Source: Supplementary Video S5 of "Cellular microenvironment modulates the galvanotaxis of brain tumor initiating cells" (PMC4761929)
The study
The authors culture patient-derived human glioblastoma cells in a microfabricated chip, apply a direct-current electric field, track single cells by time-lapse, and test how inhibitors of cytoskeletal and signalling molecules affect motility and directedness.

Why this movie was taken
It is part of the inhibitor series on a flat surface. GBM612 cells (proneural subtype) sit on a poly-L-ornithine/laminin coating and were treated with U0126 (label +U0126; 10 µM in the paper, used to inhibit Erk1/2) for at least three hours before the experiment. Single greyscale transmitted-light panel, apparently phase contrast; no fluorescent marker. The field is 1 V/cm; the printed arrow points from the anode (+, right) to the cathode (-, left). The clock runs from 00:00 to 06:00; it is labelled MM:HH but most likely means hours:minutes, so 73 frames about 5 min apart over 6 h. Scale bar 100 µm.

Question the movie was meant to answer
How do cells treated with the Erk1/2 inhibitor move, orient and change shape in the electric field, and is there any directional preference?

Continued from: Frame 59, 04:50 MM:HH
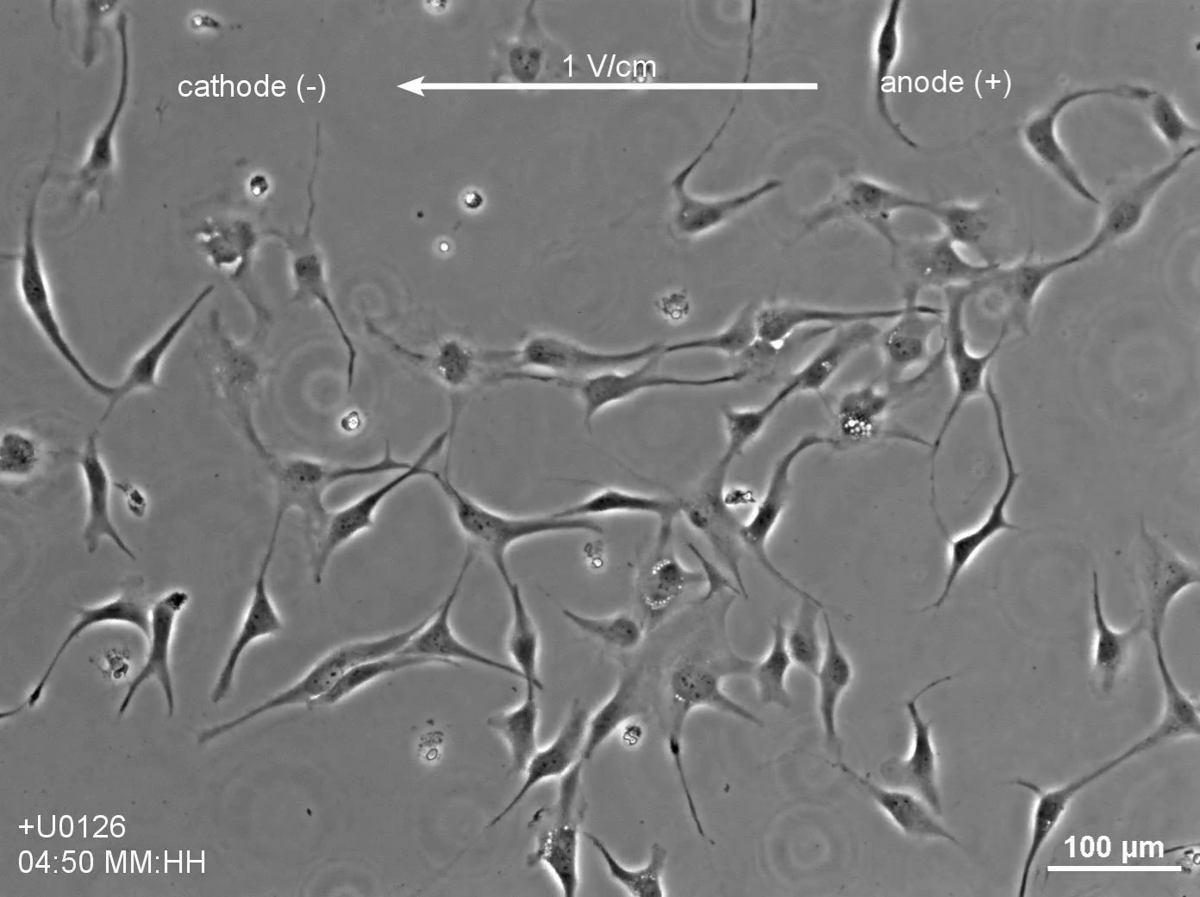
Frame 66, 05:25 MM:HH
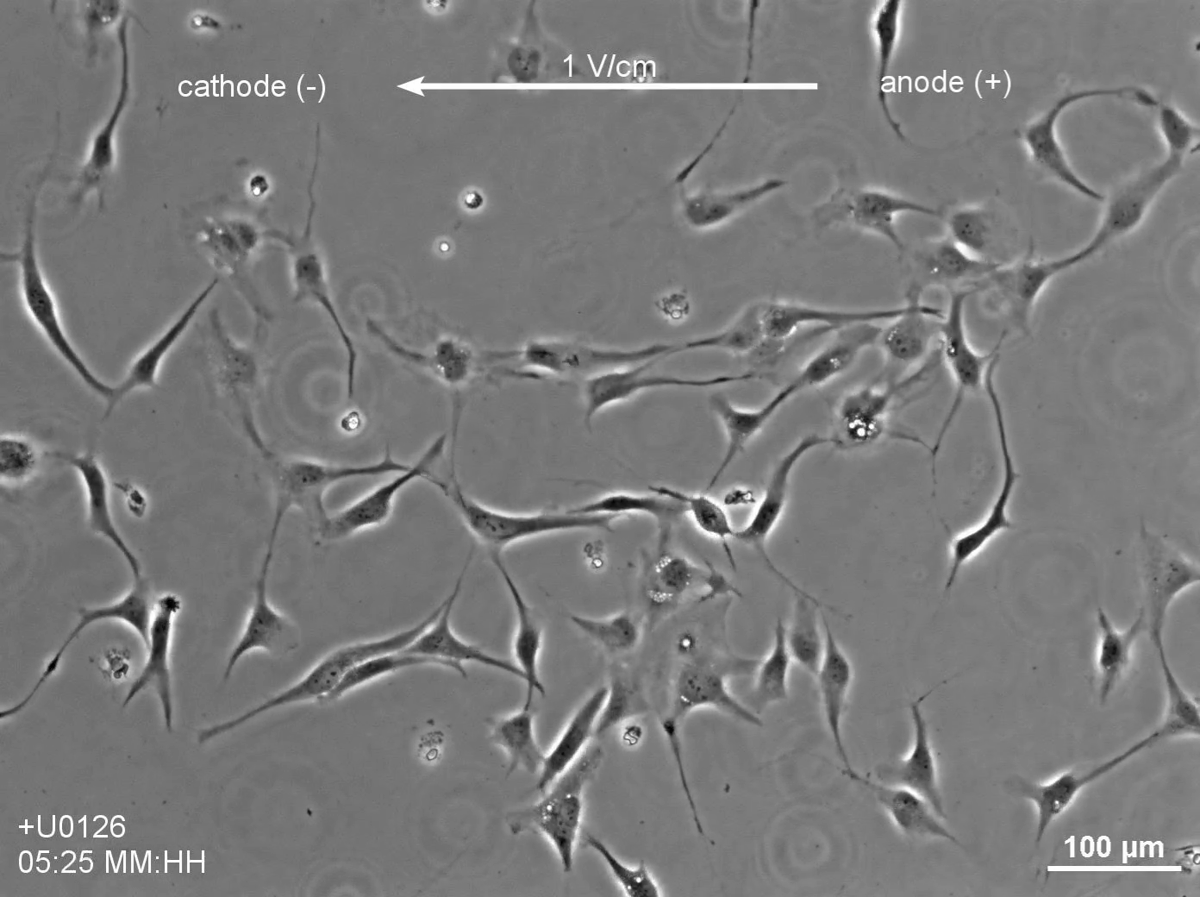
A broad cell in the central cluster is releasing its spread hold on the laminin, and may be the third to enter mitosis. Its margins draw in from about 05:10, and by 05:25 it is a compact, refractile lemon shape with thin processes still attached. Rising cortical tension and adhesion loss would explain this, and the second dividing cell likewise kept its strands. It is not yet a sphere, however, so simple contraction or early death remains possible.

Rear release now dominates in the migrators. The lower-edge spindle cell withdraws its cathode-facing tail by roughly 45 µm while its front gains only about 20 µm anodally, so it shortens into a rod. A cathode-side cell pulls in its lower tip while fanning out toward the anode, and an upper central cell edges anodally, drawing out a thinning link to the tip of a neighbour's process. These support the anodal bias despite MEK inhibition. Contact still competes: near the cathode, one cell extends across the field and joins its neighbour.

Membrane activity also rises in several cells from about 05:15. Dark folds appear on an anode-side cell and on one in the upper central row, and a dark ring closes around a bright compartment in a broad central cell. This looks like ruffling and macropinocytosis, although uptake of floating debris is possible.

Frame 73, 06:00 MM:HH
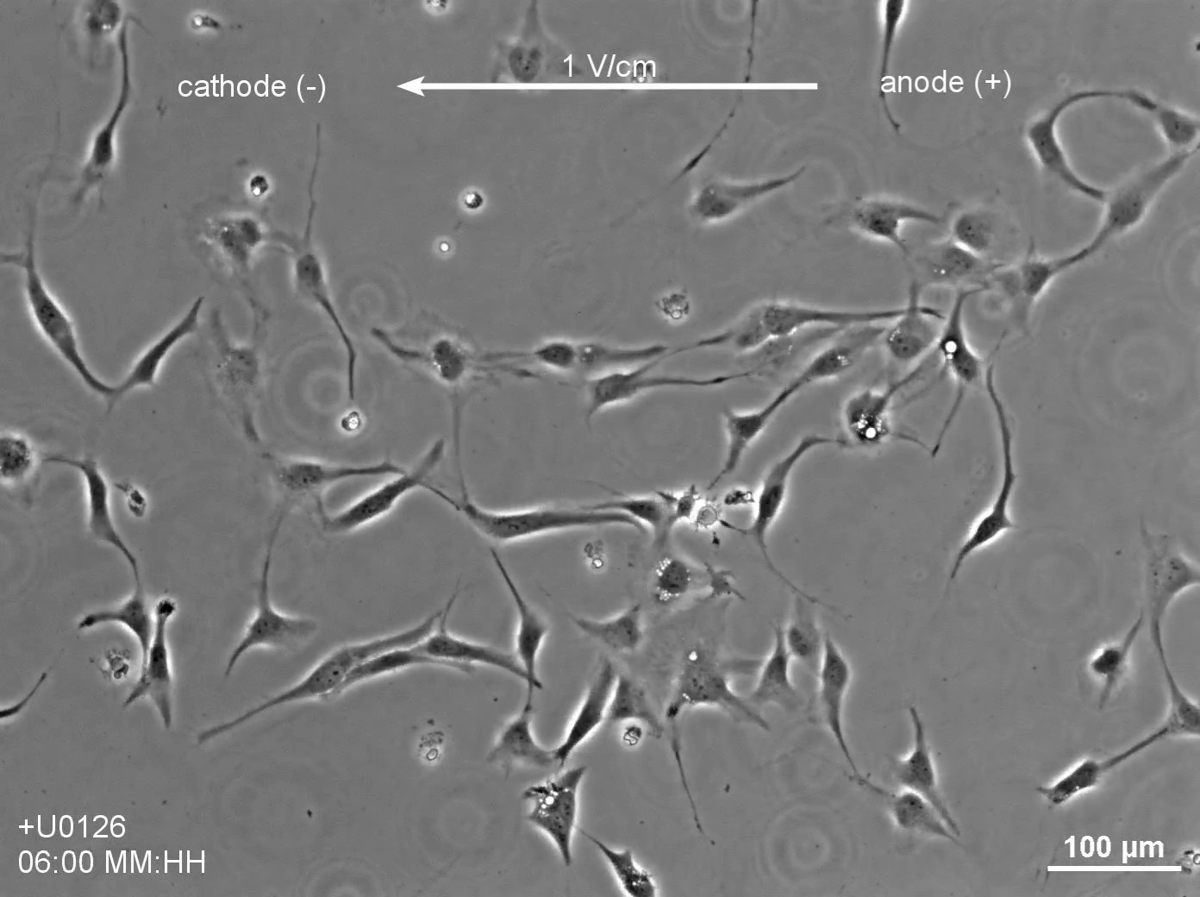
The central cell did enter mitosis, probably the third to do so. It is a bright sphere by about 05:35–05:40 and stays round for roughly 15–20 minutes, while one of its processes detaches and shrinks to a dark dot. By 06:00 it is two unequal, blebbing bodies lying roughly along the field axis, in line with the two strands it kept. Blebbing fits the cortical contraction of cytokinesis, as in the first division, but with no respreading before the movie ends, a late failure or death remains possible.

Where membrane had folded at 05:25, single round refractile vacuoles about 5–8 µm wide now sit in three cells. Closing ruffles would make such macropinosomes.

The migrators mainly release cathode-facing attachments. Near the cathode, the spindle cell that entered early loses its tail's contact with a process of a neighbour beyond the field, and the tail recoils; near the anode, another cell draws in its cathodal arm by about 20 µm. The upper central cell and the long central cell each extend 15–25 µm anodally, while the lower-edge rod advances obliquely less far. One cathode-side cell instead retracts its anodal tip.

Over six hours MEK-inhibited cells still protrude, divide and show a slow but consistent anodal bias: of 46 bodies followed, 30 end more than 10 µm nearer the anode and none that far nearer the cathode. Without an untreated comparison in this movie, the drug's effect cannot be judged here.

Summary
These MEK-inhibited glioblastoma cells migrate by extending actin-driven processes over laminin, pulling the body forward and releasing the rear. These machines are inferred from shape, since nothing is labelled. During the first 90 minutes the cells mainly sample their surroundings, with processes turning over faster than most bodies travel. Anodal extension and loss of cathode-facing processes then become more common, and the mean anodal shift of cell bodies grows from about 3 µm in the first 90 minutes to 6–7 µm in the last. The lower-edge spindle cell couples front and rear best: its body ends more than 100 µm nearer the anode than at 01:30, while crossing the field about as far. A spindle cell that entered at the cathode-side edge gains nearly 90 µm anodally over the movie. Neighbour contacts repeatedly form and part, probably deflecting or holding cells; one holds that cell's tail until about 05:55.

Two cells round up and divide, splitting by about 02:40 and 04:00, and their daughters respread. A third rounds by 05:35–05:40 and is two blebbing bodies at 06:00, its outcome unresolved. Several cells carry fluctuating bright vesicles, and three gain a large single vacuole after 05:15.

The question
Treated cells remain motile and remodel continuously, with a slow but consistent anodal preference. Of 46 bodies followed for six hours, allowing for a 6 µm anodal drift of stationary debris, 30 end more than 10 µm nearer the anode and none that far nearer the cathode; the mean shift is only about 17 µm. They become bipolar, forked or compact without adopting one common axis. The bias is best seen by comparing 01:30 with 03:40, 04:50 and 06:00, in the lower-edge spindle cell, the upper central cell and the long central cell. Other glioblastoma cultures also go to the anode [PMC9027426], whereas U87 glioma cells go to the cathode and lose directedness when Erk signalling is inhibited [PMC3629049]. In the paper's untreated companion movie the cells also shift anodally at 1 V/cm, at a roughly similar rate, so there is no sign that U0126 abolishes or reverses the response. That is one field per condition, tracking was less complete in the untreated one, and without a field-off control or an Erk readout this movie cannot show what the inhibitor or field caused.

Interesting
First, dividing cells treat their old processes differently. The second keeps two strands on the laminin and its daughters respread along both (03:40–04:50), and the third cleaves in line with its strands. The first splits at a steep angle to its process and leaves part of it behind, probably as an anucleate fragment that still changes shape at 06:00. In other cells Ras-Erk signalling severs retraction fibres and MEK inhibition prevents this [PMC7614879]; here whole processes still pinch off under U0126. I am confident of the reuse and the severing, less of their causes. Label integrins and actin, sever strands by laser before cleavage, and compare division axes with the field on and off.

Second, large vacuoles form within minutes where dark membrane folds had just appeared (05:15–05:40), and smaller vesicles enlarge and shrink in spread cells (00:00, 01:30, 04:50). This fits macropinocytosis, in which closing ruffles take up fluid; glioblastoma cells can build up phase-lucent vacuoles this way [PMC4329815]. Uptake of floating debris and stress remain possible. Use fluorescent dextran and Rab5/LAMP1 markers, with vehicle and field-off controls.

Third, release from neighbours may limit rear retraction. A cathode-side cell's tail stays joined to another cell's process for over two hours, and recoils when the link parts (05:55–06:00). The break is clear; a role for Erk is speculative. Compare contact lifetimes in untreated and sparse cultures, and vary myosin activity.

